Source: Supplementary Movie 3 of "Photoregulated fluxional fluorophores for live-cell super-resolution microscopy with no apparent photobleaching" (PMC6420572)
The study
The authors make PFF-1, a small dye that a violet light pulse converts to a form switching on its own between dark and fluorescent states. They use it to locate single molecules in living cells and to follow small organelles over time.

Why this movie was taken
It is part of the imaging of synaptic vesicles in live human neurons differentiated from SH-SY5Y neuroblastoma cells. Cells received 500 nM PFF-1 for 10 min, without washing; the dye fluoresces most strongly in acidic compartments and is used here to label synaptic vesicles. One 405 nm pulse (20 ms) was given, then imaging was at 561 nm (20 ms exposures). Single panel: a 2D reconstruction from single-molecule localizations in part of one neuronal projection, whose outline is not visible. Signal is black through red and orange to white; no colour key is given. The printed clock runs from 0 to 19 s over 100 frames, about 0.2 s per frame. Scale bar 1 µm; field about 6.4 by 5.7 µm.

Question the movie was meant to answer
Where are the labelled vesicles in the projection, and how do their positions change, if at all, over these seconds?

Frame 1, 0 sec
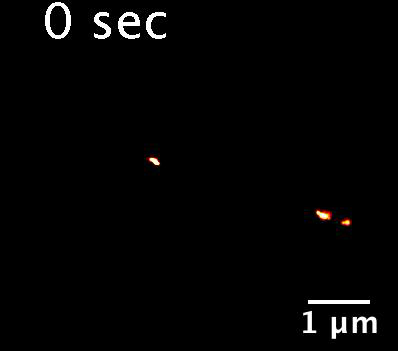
A synaptic vesicle is a membrane sac, typically 40-50 nm across in other neurons, whose V-ATPase pumps protons into its lumen. The resulting gradient drives transmitter loading. Vesicles can be tethered in clusters, jostle locally, or travel along the projection on microtubules pulled by kinesin or dynein. PFF-1 fluoresces most strongly in such acidic lumens, and after the violet pulse the converted molecules blink on and off spontaneously, so successive localizations can test whether each compartment stays put, wanders or is carried.

At the start, the projection shows three separate labelled compartments: one alone, and two neighbours about 0.4 µm apart, roughly 3 µm from it. That sparse spacing suggests individual vesicles or tiny groups rather than a packed bouton, although unconverted or dark dye would leave other vesicles unseen, so the empty stretches are not proof of absence. The lone spot and the larger neighbour are elongated, about 0.2 µm long, more than one typical vesicle; each could be several vesicles, one moving while localizations accumulated, or localization error. Lysosomes and other acidic carriers could also take up the dye. The three lie roughly along a slanting line, which may follow the hidden neurite, but a single frame cannot show movement.

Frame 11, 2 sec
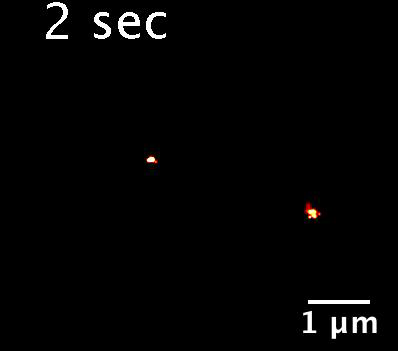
The labelled compartments are behaving differently. The lone one wanders over about 0.15 µm, first slightly toward the others and then back past its start, without net transport, as expected of a vesicle or small cluster on a loose tether, perhaps synapsin or the actin meshwork.

The acidic material by the neighbouring pair is mobile: PFF-1 localizations first concentrate at the outer position for about 0.6 s, then spread as a streak up to about 0.7 µm long, and by 2 s gather about 0.6 µm back toward the lone compartment. Since the streak fills the gap and the final spot lies beyond both starting positions, blinking of two fixed vesicles fits poorly. The pair I described may instead have been one carrier caught at two places, though two mobile vesicles remain possible.

Once it leaves the outer position its centre moves inward at about 0.5 µm/s, with no reversal in the last four steps. That is within the range of kinesin or dynein transport, and also of the actin-dependent bouts reported for recycling synaptic vesicles in hippocampal axons (PMC7578807); diffusion confined by a narrow neurite is not yet excluded.

A faint localization also flickers near the start about 1.75 µm beyond the lone compartment, either stray dye or a sparsely labelled vesicle.

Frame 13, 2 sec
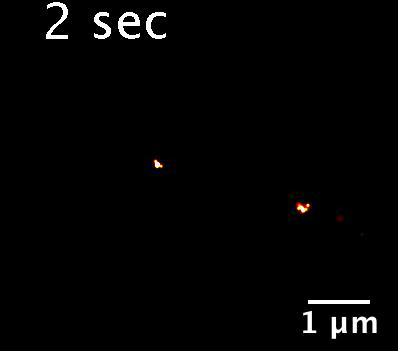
Both acidic compartments have shifted toward each other, roughly along the presumed neurite axis. The mobile one continues inward in two similar steps, about 0.17 µm in 0.4 s. That keeps its pace near 0.4 µm/s and extends its run to six inward steps in a row, which favours directed transport over confined diffusion, though so short a run cannot exclude chance. Its lumpy, changing outline probably reflects which PFF-1 molecules blinked on, not membrane remodelling.

The lone compartment moves about 0.13 µm, mostly in the first step, but this only carries it back across the small area it has already wandered through and slightly past its start. A loose or slipping tether fits that, and the start of transport is possible. Because the two move in opposite directions, stage drift cannot explain both shifts.

Faint localizations also appear about 0.6 and 1 µm behind the mobile compartment, the nearer one close to where the original pair lay. They could mark a second, sparsely labelled vesicle left behind, which would revive the two-vesicle reading, but stray dye is equally possible.

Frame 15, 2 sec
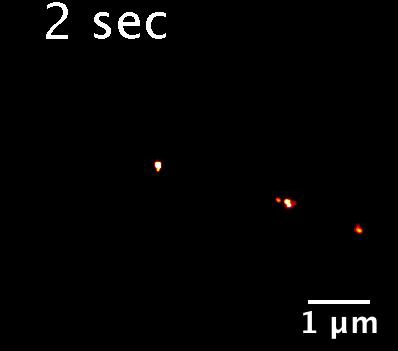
The mobile compartment is still being carried toward the lone one, now about 0.25 µm in 0.4 s, with the second step longer than the first. Eight successive inward steps make directed transport, probably motor-driven, much more likely than confined diffusion, but nothing here labels the track, which could be a microtubule or actin. A few PFF-1 localizations lie about 0.17 µm ahead on the same line; they could come from the carrier advancing during accumulation or from a separate vesicle.

The lone compartment stays within about 0.03 µm, so its earlier shift looks more like slack in a tether than the start of transport.

A third acidic compartment is now evident about 1.2 µm behind the mobile one, only about 0.2 µm from where the outer member of the pair lay. Repeated localizations near the outer faint spot make stray dye unlikely, correcting my doubt and strengthening the two-vesicle reading; the carrier seems to have left from close beside a compartment that stayed. It probably became visible as more of its PFF-1 molecules switched on, or as it entered focus. The nearer faint spot has gone; whether it was this compartment moving outward is unclear.

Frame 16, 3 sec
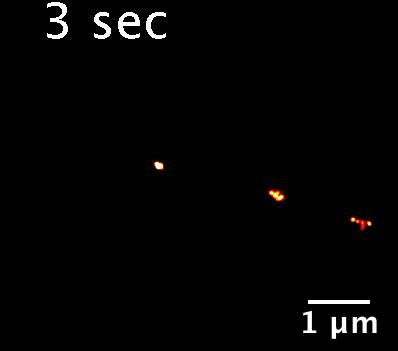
The mobile compartment is still advancing along the projection, its centre moving about 0.2 µm and narrowing the gap to the lone compartment to about 2.0 µm. It now covers the site where a few PFF-1 localizations had lain ahead, with no separate spot left there, so those more likely marked the carrier's own advance than another vesicle. This further inward step again favours motor transport. Its localizations stretch about 0.25 µm, mostly along the path, as expected if it moved while they accumulated, though several vesicles travelling together would look similar.

The third compartment has spread into scattered localizations across about 0.3 µm, on both sides of its former position, without clear net travel along the neurite. A vesicle jostling on a loose tether, a small group, or imprecise localization of dim dye could each explain this.

The lone compartment moves only about 0.02 µm, supporting local confinement and arguing against whole-field drift. The other two share a slight sideways shift, so local flexing of the neurite may contribute.

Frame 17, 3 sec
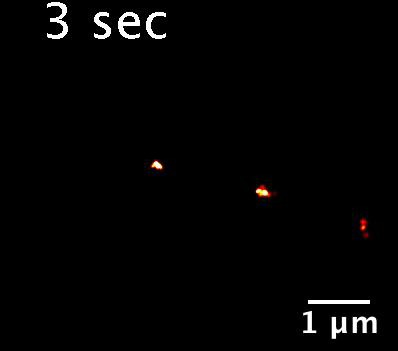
The mobile compartment is still being carried toward the lone one, its centre advancing about 0.23 µm along the presumed neurite axis and leaving a gap of about 1.8 µm. A faint tail of PFF-1 localizations lies behind it, over its previous site, as expected if the carrier moved while they accumulated. The lack of reversal over this run favours directed transport further, and its pace has risen to about 1 µm/s over the last two steps. Kinesin or dynein on a microtubule could do this; so could actin-based transport, since single synaptic vesicles in hippocampal axons make actin-dependent bouts with a median speed near 1 µm/s (PMC7578807).

The third compartment stays in the same region, but its dim localizations now spread about 0.3 µm mostly across the axis, where before they lay mostly along it. That change fits a vesicle wandering on a loose tether, or imprecise localization of few molecules, better than transport.

The lone compartment shifts only about 0.03 µm, so it remains confined. The other two no longer share a sideways shift, which weakens my suggestion of local neurite flexing.

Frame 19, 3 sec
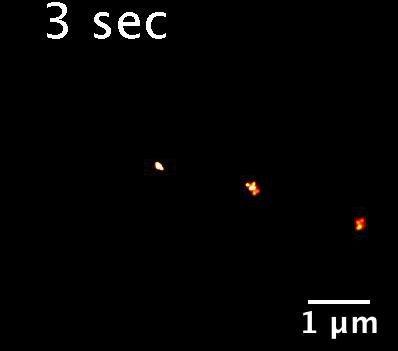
The mobile compartment is still being carried toward the lone one but has slowed, advancing only about 0.18 µm over both steps and leaving a gap near 1.6 µm. It had covered about 0.2 µm in each of the two steps before this; now it covers about 0.12 and then 0.07 µm, as a motor meeting resistance, or a bout nearing its end, would produce. It has now moved roughly 1 µm inward since 2 s without an evident reversal, averaging about 0.65 µm/s, so free or confined diffusion becomes a poor explanation compared with directed transport, whatever its track. Its PFF-1 localizations form several lobes across about 0.2 µm, which could be a few vesicles moving together, or one vesicle blurred by motion and localization error.

The third compartment gives a stronger signal and gathers to about 0.2 µm, probably because more dye molecules are on or it lies better in focus. Its centre shifts sideways and partly back, with about 0.08 µm net displacement, so it still appears to jostle locally; its earlier wider spread may have been mostly imprecise localization of dim dye.

The lone compartment moves only about 0.03 µm and remains confined.

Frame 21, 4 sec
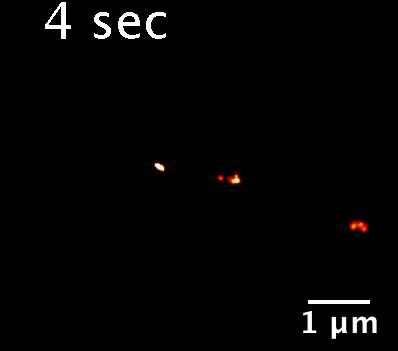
The mobile compartment is still being carried inward, but unevenly, as expected of a motor that slows or briefly pauses and then runs. Its densest PFF-1 signal stays almost in place during the first step, extending the slowdown, while sparse localizations appear up to about 0.2 µm ahead. In the second step it moves about 0.3 µm, reaching roughly where those lay, and leaves a gap near 1.2 µm. Averaged over both steps it covers about 0.3 µm in 0.4 s, so it has regained the pace it had before slowing.

A dim group again lies about 0.2 µm ahead. Motion during accumulation explains this well, since earlier leading spots were also overtaken, but a second vesicle travelling in front at a similar pace now deserves more weight.

The third compartment gathers, then spreads into a dimmer arc about 0.3 µm long, with net displacement of only about 0.05 µm. That fits blinking dye and local jostling, not transport. The lone compartment shifts about 0.02 µm, so it remains confined.

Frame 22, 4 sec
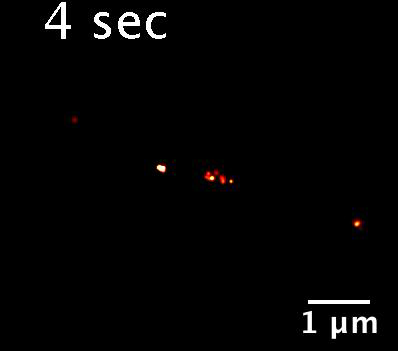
The mobile compartment is still being carried toward the lone one, but its PFF-1 localizations now form a broken string about 0.4 µm long instead of one dense spot. The string's centre lies roughly 0.25 µm farther inward, leaving a gap of about 0.9 µm. Its rear reaches back almost to the previous dense site, as expected of a carrier that moved while blinking dye was sampled along its path. Two or more vesicles travelling at a similar pace, one leading by about 0.2 µm, would fit equally well and remain possible.

The third compartment contracts from an arc to a compact spot, shifting only about 0.05 µm, which supports dye blinking and local jostling. The lone compartment moves about 0.03 µm and remains confined.

A faint localization appears about 1.6 µm beyond the lone compartment, roughly continuing the presumed neurite path and about 0.25 µm from the faint flicker seen there near the start. Stray dye is still possible, but a second appearance in the same short stretch makes a fourth, sparsely labelled compartment more plausible.

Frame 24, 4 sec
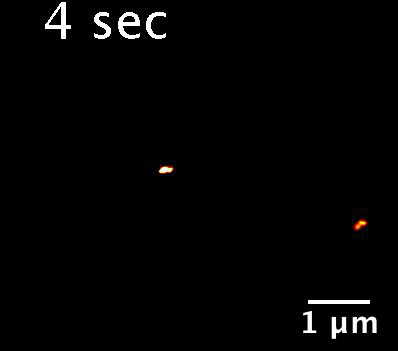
The mobile compartment has either reached the lone one or gone dark just short of it. In the first step it is still carried inward, about 0.25 µm, while its PFF-1 localizations become fewer and dimmer and split into two groups about 0.2 µm apart. In the second step it no longer appears separately, and the lone compartment lengthens from about 0.13 to 0.23 µm, covering about half as much area again, with a new lobe on the side facing the approaching carrier.

That lobe is what arrival would produce, but the front would have had to jump about 0.45 µm in 0.2 s, nearly twice its pace in the two steps before. With the signal already fading, dye switching off, bleaching or loss of focus is at least as likely; the lobe could then be the lone compartment jostling. Neither docking nor fusion can be inferred.

The small shifts of the lone compartment have added up: before the lobe appears it has already crept about 0.25 µm toward the carrier since 2 s, so it is loosely held rather than fixed. The third compartment becomes two-lobed but stays in place, still consistent with local jostling. The faint spot beyond the lone compartment is dark again, as sparse blinking or stray dye would both give.

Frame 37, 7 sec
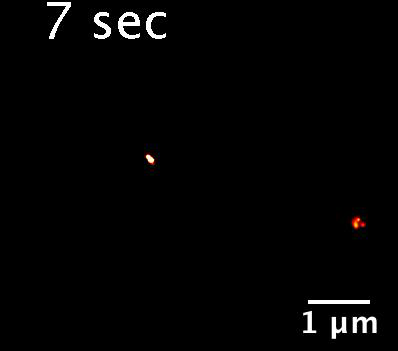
The lone compartment has drifted back to about where it began, undoing its creep toward the carrier. Its lobe disappears within about 0.4 s, it then sits almost still until about 6 s, and it moves about 0.25 µm outward in the last 1.2 s, at roughly 0.2 µm/s, ending less than 0.1 µm from its place at 0 s. The third compartment ends within about 0.06 µm of its start, so stage drift cannot explain the shift. An excursion of about a quarter of a micrometre followed by return is what a loose, springy tether or a small confining pocket would give, though weak, intermittent motor pulling first one way and then the other would also fit.

The mobile carrier does not reappear short of the lone compartment. It may have joined it, bleached or left focus; since the lone compartment regains its earlier compact size, a lasting union is not established, although overlapping vesicles in a saturated spot would be hard to tell from one.

PFF-1 briefly lights a spot about 1.5 µm beyond the lone compartment, near the two earlier faint ones. This recurrence further favours a sparsely labelled fourth compartment. The third only changes outline, consistent with blinking and local jostling.

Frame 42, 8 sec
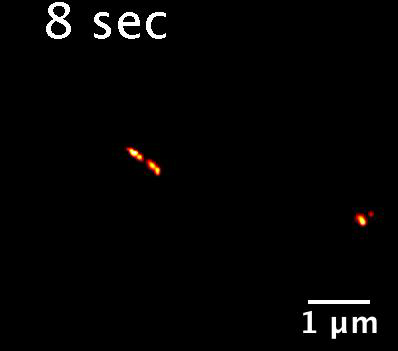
The lone compartment appears to be coming apart along the projection, most simply because it held at least two acidic vesicles that are now separating. It first pauses, compact and within about 0.03 µm, then lengthens with a faint trail on its inner side. In the last step its PFF-1 localizations form two similarly bright, elongated groups centred about 0.4 µm apart, the outer about 0.25 µm outward of the former site and the inner about 0.15 µm inward. Opposing motors or a loosened tether could separate them this way.

A two-vesicle site makes the carrier's earlier arrival more plausible, but does not prove it. A single vesicle shuttling while localizations accumulated, or a larger acidic organelle stretching into a tubule, could also give a broken streak, and only persistence of two groups would settle it.

The third compartment fades and recovers with only about 0.08 µm net shift, consistent with dye blinking and local jostling, and arguing against stage drift.

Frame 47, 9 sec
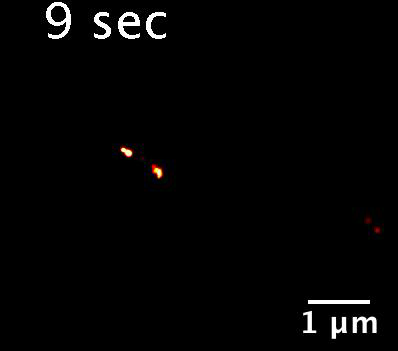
The acidic material at the lone site is spreading along one narrow track, but not by a simple split. Its PFF-1 localizations first break into three groups, then gather into a bright spot between the two former groups, with a small neighbour about 0.2 µm inward. They next form a string about 0.6 µm long, and end as two compact spots about 0.6 µm apart with an almost empty gap.

My earlier picture of two vesicles steadily separating was too simple. Two vesicles moving independently along one line, approaching and then parting, fit best; the line could be a shared microtubule, an actin filament or just the narrow neurite. The brief gathering and the string still allow one vesicle shuttling quickly, or a thin acidic tubule whose dye molecules light in turn. The clean final gap favours two, if it lasts.

The third compartment creeps about 0.1 µm away from the lone site over the first 0.8 s while still bright, then fades to two faint spots lying farther out. Bleaching, dye switching or loss of focus could dim it, and the last position rests on few localizations, but the steady creep beforehand suggests that part of the shift is real, as a vesicle on a loose tether would make.

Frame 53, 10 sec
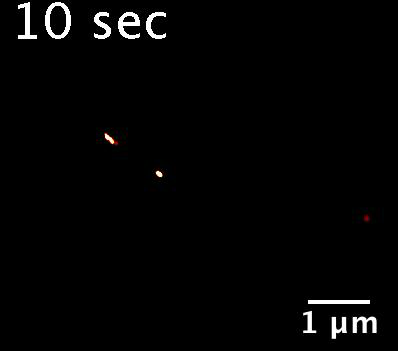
Two separate acidic compartments now best explain the former lone site, because its PFF-1 groups stay distinct for more than a second and end about 0.95 µm apart. Earlier, faint localizations between them, and a string about 0.3 µm long at the inner one, still allowed a tubule or shuttling vesicle. The empty gap at the end makes both unlikely, though an unlabelled link cannot be excluded.

The outer compartment shifts slightly, stays within about 0.05 µm for roughly 1 s, then jumps about 0.25 µm outward in the last 0.2 s. It stretches along its path with a dim tail behind, as expected if it moved while localizations accumulated. A tether release or a motor starting a run could do this; one step at about 1.2 µm/s, within reported fast axonal transport, cannot decide.

The inner compartment stays put and gathers to a compact spot, probably held or paused. The third brightens briefly at its outward position, about 0.2 µm from its usual place, so that shift was not just imprecise localization of a few molecules. It then dims and flickers partly back, as a vesicle wandering on a loose tether would.

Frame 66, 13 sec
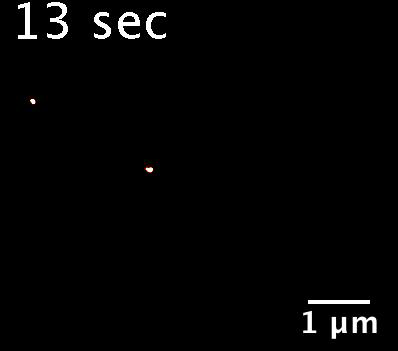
The outer compartment is making a sustained run away from the other sites and then stopping, so its last jump now looks like the start of motor transport rather than a simple tether release. It advances about 0.4 µm in each of the first two 0.4 s steps and slightly less in the third (about 1 µm/s). It then slows and sits within about 0.05 µm for roughly the last 0.8 s, having covered about 1.4 µm. A motor detaching, an obstacle or capture by tethers could each halt it; the frames cannot say which.

Its PFF-1 localizations form a beaded string about 0.35 µm long early in the run, then condense to a compact spot as it slows. That link to speed favours motion during accumulation over a stretched tubule. With a gap of about 2.2 µm, two separate compartments are well supported.

The inner compartment creeps about 0.17 µm the same way, so "held" was too strong; hindered transport or a loose tether fits. The third flickers near its old site and ends undetected, probably from bleaching or dark dye.

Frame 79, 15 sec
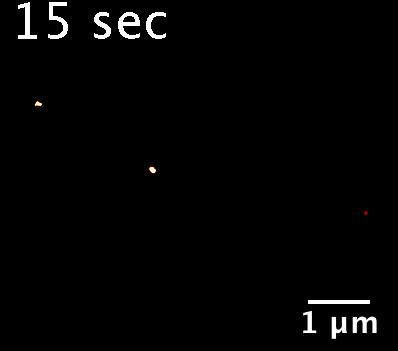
The outer compartment now appears to be held where its run ended. It stays within about 0.03 µm for roughly 2 s, then shifts only about 0.06 µm inward at the end. If its motor had simply let go, a vesicle free to diffuse would probably have wandered several tenths of a micrometre in that time. Capture by tethers or actin, or a stalled but still attached motor, therefore fits better than free release. The final shift is too small and recent to call a reversal.

The inner compartment drifts only about 0.05 µm inward, mostly early, so its outward creep has not continued and a loose tether fits better than hindered transport. Both compartments stay compact while nearly still, which supports my reading that the earlier strings were motion during accumulation.

PFF-1 flashes in the third compartment's old region in three short episodes, near 14, 14.6 and 15.6 s, all within about 0.15 µm, with dark gaps between. It probably remains there with few molecules emitting, so complete bleaching or departure is less likely than I suggested.

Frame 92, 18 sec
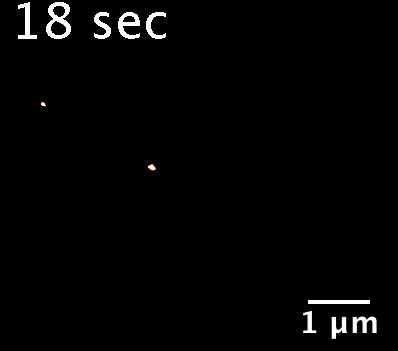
The outer compartment remains held near the end of its run, but is now slipping slowly back toward the others. It moves about 0.08 µm inward, mostly in the second half of the interval and in small steps the same way, so the earlier inward shift now looks like the start of a slow creep. At under 0.1 µm/s, more than ten times slower than its outward run, a yielding tether or moving actin support fits better than renewed motor transport, and a rigidly stalled motor becomes less likely.

The inner compartment makes one small sideways shift of about 0.06 µm and then stays close, as a loosely tethered vesicle would. The two move differently, so stage drift cannot explain both.

PFF-1 keeps flashing in the third compartment's old region, once as three spots across about 0.2 µm, with dark gaps between. This strengthens the reading that acidic material persists there with few molecules emitting; its apparent jumps mostly reflect sparse, imprecise localizations.

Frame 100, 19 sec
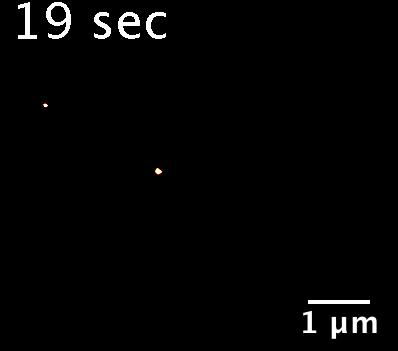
The inner compartment slips about 0.12 µm back toward the third compartment's region after holding still for roughly the first half of the interval, as a vesicle on a loose tether or starting a short motor pull might. The outer one continues its slow creep the same way, about 0.04 µm, supporting a yielding tether or moving support over renewed fast transport. Uniform stage drift cannot explain such unequal shifts, but local stretching or flexing of the neurite could contribute.

Acidic material clearly persists at the third site: PFF-1 flares more strongly than in its other flashes here, dims, returns as lobes across about 0.15 µm, then goes dark. Its centre wanders over about 0.25 µm and ends slightly farther out; with so few localizations, jostling and imprecision remain likelier than transport.

By the end, two compartments stay visible about 2.1 µm apart, both nearly held after one had run outward. Vesicle-like behaviour fits, but these positions alone cannot identify the organelles.

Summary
Acidic lumens retain bright PFF-1, and after the violet pulse its blinking reports where each compartment sits. Vesicle-like carriers in the projection alternated between being held near a few sites and being transported, probably by tethers and by motors on a microtubule or by actin; none of these is labelled.

At 0 s, labelled material lay at a lone site and, about 3 µm away, at a neighbouring pair. From about 1 to 4.4 s, one compartment left from close beside the site where a third compartment then became evident, and travelled more than 2 µm toward the lone site. It averaged about 0.75 µm/s, slowing near 3.5 s and speeding up again, then was lost near the lone site. The third compartment stayed in its region, wandering about 0.2 µm. The lone compartment crept about 0.25 µm toward the carrier and by 7 s had returned to where it began. From about 8 to 10 s, material at the lone site spread and resolved into two compartments. Between 10 and about 12 s, one ran roughly 1.4 µm farther in the same direction, at about 1 µm/s, then slowed to a stop. To 19 s it crept slightly back, the other stayed near the original lone site, and the third flashed intermittently.

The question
The movie answers this partly. Labelled compartments lie along a slightly bent line about 5.7 µm long, and their behaviour differs. The 0, 3 and 4 s frames show one approaching the lone site and then no longer separate, while the third stays in its region. The 10 and 19 s frames show one compartment moving away while its partner remains; the separation grows from about 0.95 to 2.1 µm. Unequal motion rules out uniform stage drift, and the carrier's unbroken series of inward steps makes diffusion a poor explanation.

Identity remains open: no vesicle protein is marked, and lysosomes or endosomes could also take up the dye. Vesicle number, direction relative to the cell body, and the carrier's fate at 4 s are unresolved, because blinking, bleaching, focus and the saturated display also change or hide the signal.

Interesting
First, both runs go the same way, separated by about 6 s near the lone site. One carrier may have arrived, paused and continued, or the runner may have been a resident vesicle. Faint flashes at about 0, 4 and 5 s lay within about 0.2 µm of the route the runner later took, so sparsely labelled material may already have been there. The shared direction is fairly certain, the shared identity is not. Photoactivating single vesicles, with tubulin labelled and the cell body in view, would test this.

Second, the track is unknown. In hippocampal axons, recycling synaptic vesicles move in actin-dependent bouts of about 1 µm that survive microtubule loss, with a median speed near 1 µm/s, while VAMP2-tagged transport packets depend on microtubules (PMC7578807). Both runs here fit such bouts. A companion movie of similar neurons shows one carrier going about 16 µm one way at about 1.8 µm/s, which may be a different kind of transport. Comparing nocodazole with latrunculin would separate the two.

Third, the site where the carrier was lost still holds a compartment at 19 s, about 0.2 µm from the lone one's start, and the carrier set out from beside another lasting site. These could be capture sites, perhaps forming boutons; confidence is low from one projection. Imaging synapsin, bassoon and actin, then disrupting actin, would test it.

Fourth, the runner decelerated over about 1 s and later crept back at under 0.1 µm/s. A yielding tether or moving actin could explain this; the creep is moderately certain, its cause a guess. Fixed fiducial markers plus labelled membrane and actin would separate vesicle slip from neurite flexing, and motor inhibitors would test a stalled motor.

